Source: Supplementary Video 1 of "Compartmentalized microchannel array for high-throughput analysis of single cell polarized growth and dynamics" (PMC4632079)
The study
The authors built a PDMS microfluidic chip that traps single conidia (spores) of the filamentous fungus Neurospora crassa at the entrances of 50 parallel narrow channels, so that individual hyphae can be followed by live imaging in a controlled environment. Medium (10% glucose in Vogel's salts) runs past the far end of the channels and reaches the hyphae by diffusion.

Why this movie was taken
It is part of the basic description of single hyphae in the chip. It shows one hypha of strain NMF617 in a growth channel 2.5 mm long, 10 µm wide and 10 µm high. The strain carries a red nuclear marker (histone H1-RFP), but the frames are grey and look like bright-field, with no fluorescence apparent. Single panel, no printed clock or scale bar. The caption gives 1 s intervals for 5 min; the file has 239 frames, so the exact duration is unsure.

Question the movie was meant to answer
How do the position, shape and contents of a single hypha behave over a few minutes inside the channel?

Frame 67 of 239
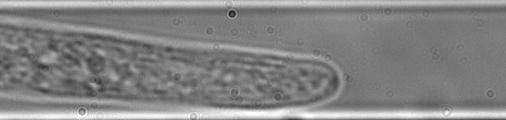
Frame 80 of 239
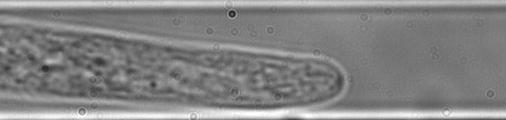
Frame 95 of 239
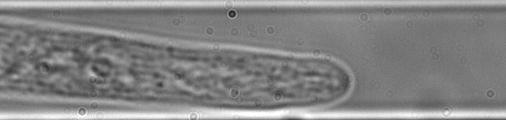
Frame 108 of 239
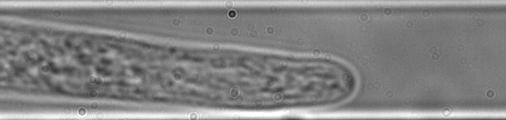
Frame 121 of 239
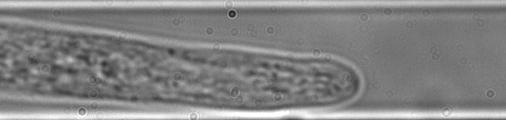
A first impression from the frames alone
A small dense granule stays at one cortical site for about 70 frames while the tip and nearby cytoplasm move past it. A dark, sub-micrometre granule beside the far flank appears in many sampled frames (62, 69, 75, 82, 95, 96, 103, 109, 121, 123, 130, 133). It wanders about half a micrometre forward and back around nearly the same place on the channel. Over the same frames the tip gains about 2.5 µm and most contents about three quarters of that. The notes read its rearward slip at 116 to 128 as a motor reversal. The longer record looks more like an object on a short elastic leash to the static cortex, with the slip as recoil. In Neurospora, Woronin bodies are dense, about this size, and known from other work to be tethered to the cortex by the Leashin protein, so a tethered Woronin body is a plausible guess. A cortical lipid droplet or a plasma-membrane patch is also possible. Bright-field cannot identify it, and I cannot be sure it is one granule in every sampled frame.

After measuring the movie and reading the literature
One granule shuttles in place beneath hyphal wall
In one growing fungal thread, one half-micrometre dark granule just under the cell wall gained no ground for about 80 frames while the tip moved on, but its runs in both directions do not look like an object being dragged and recoiling on a short elastic leash.

What cannot be tested comes first. Nothing in this bright-field movie identifies the granule or its motor or tether, and the other two movies hold one bright-field frame each. The case is one granule in one hypha.

A hypha grows at its tip while its contents are carried forward behind it. An organelle that gains no ground must be held, moved backward, or sitting in a slow layer. The first reader proposed a short elastic leash to the cortex.

The observation holds. A dark spot about 0.57 µm wide lies just inside the flank away from the nearer wall. It can be followed in 81 of 81 frames from 58 to 138, with no step over 1.9 px. The site had low contrast before it arrived (10.7 against 25.3), so it is not a fixed speck. Its net slope is 0.005 px/frame, against 0.397 for the tip and 0.23-0.43 for nearby cytoplasm. Its distance to the tip grows from 16.3 to 19.1 µm between frames 62 and 133. Such reversal is unusual here: a backward excursion of 10 px or more occurs in 1 of 32 moving tracks, this one, though motionless tracks were filtered out.

A short leash with recoil fits poorly. Recoil should slow as it nears rest. In 3 of 3 backward slips a straight line fits better than an exponential ending within 4 px of the turning point. The forward run before the main slip is faster than the tip and the surrounding texture, and during the slip 6 of 6 neighbouring patches kept moving forward, which argues against passive flow. Against my reading, the slips have only 5-13 points, and if the rest point may lie far away the exponential fits about as well, slightly better for frames 117-127. A long, soft tether therefore survives. The mean-square displacement decides nothing, because its test has little power. A generally slow cortical layer has weak support once static features are removed (0.23 against 0.31 px/frame). After frame 138 identity is lost.

My reading, inferred at about 55%, is an organelle near the cortex moved in both directions by opposed forces. Its speed is far below fungal long-run transport. Cortical Woronin bodies held through LAH-1 are known in Neurospora, and two-way movement of these bodies is described in Aspergillus, so neither part is new in kind. The source passages and Figures 1-5 do not show the granule; Figure 6 concerns gene expression and was not opened. One unlabelled granule deserves a modest score.

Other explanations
1. Tether to the cortex, e.g. a Leashin-held Woronin body (about 25%). For: no net advance, cortical position, MSD near 0.3 µm² from about lag 12; a long soft tether is allowed by the free fit. Against a short leash: 3 of 3 slips without the required slowing, forward run faster than flow, forward drift before frame 58. The plateau is not proof: driftless walks made from the granule's own steps are this confined 20% of the time, or 6% with cytoplasmic drift. That test flags simulated tethers in only 3-9% of cases, so it excludes nothing. A tethered body under motor tug is possible.
2. Persistent wandering without attachment (about 15%). For: those p-values. Against: the slip opposes all 6 neighbouring patches, and 10 px reversals are found in no other of 31 moving tracks.
3. Passive local backflow (under 3%). Against: 6 of 6 patches moved forward.
4. Speck, drift, or several granules passing through, for frames 58-138 (under 3%). Against: contrast history and continuous tracking; dust stays fixed while it moves.

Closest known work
Nearest: PMC2690989 (opened, passages). Neurospora Woronin bodies are made in the apical compartment and bind the cell cortex through LAH-1/WSC; they are immobilized in sub-apical compartments. Same: cortical, dense, about this size. Differs: labelled and genetically tested; here unidentified and mobile. Left as new: one unlabelled track of short reversals in an apical compartment; I saw no such tracking in the passages read.
PMC2694278 (opened): commentary on the same tether.
PMC9882315 (opened, passages): Woronin bodies and peroxisomes move both ways in Aspergillus nidulans by hitchhiking on early endosomes; 10% of movements are long. Differs: species, label, speed about 1.7 µm/s in long runs.
PMC5133687 (opened, passages): review; cortical Woronin bodies, and kinesin-3 and dynein moving early endosomes in N. crassa.
PMC10124863 (abstract only): prevacuolar compartments, 1-3 µm, larger.
PMC2794216 and PMC3697463 could not be opened.

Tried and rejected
- Tracking past frame 138: the greedy tracker jumped to other dark structures; those positions were discarded.
- MSD plateau as evidence for a tether: not distinguishable from a persistent walk, and the test lacks power.
- First recoil fit as decisive: its exponential sat on a parameter bound, so it was replaced by constrained and free fits on three slips; the free fits do not separate recoil from a straight run.
- Slow cortical layer as the explanation: the first shallow median (0.13 px/frame) included static fringe features; after filtering it is 0.23.
- A roughly 25-frame rhythm: autocorrelation at lags 24-28 is only 0.06-0.11.
- Coupling to neighbouring cytoplasm: r from -0.36 to 0.41; one of six patches reached circular-shift fraction 0.04, and it did not reverse in the slip.
- Repetition: one bright-field frame in each other movie.

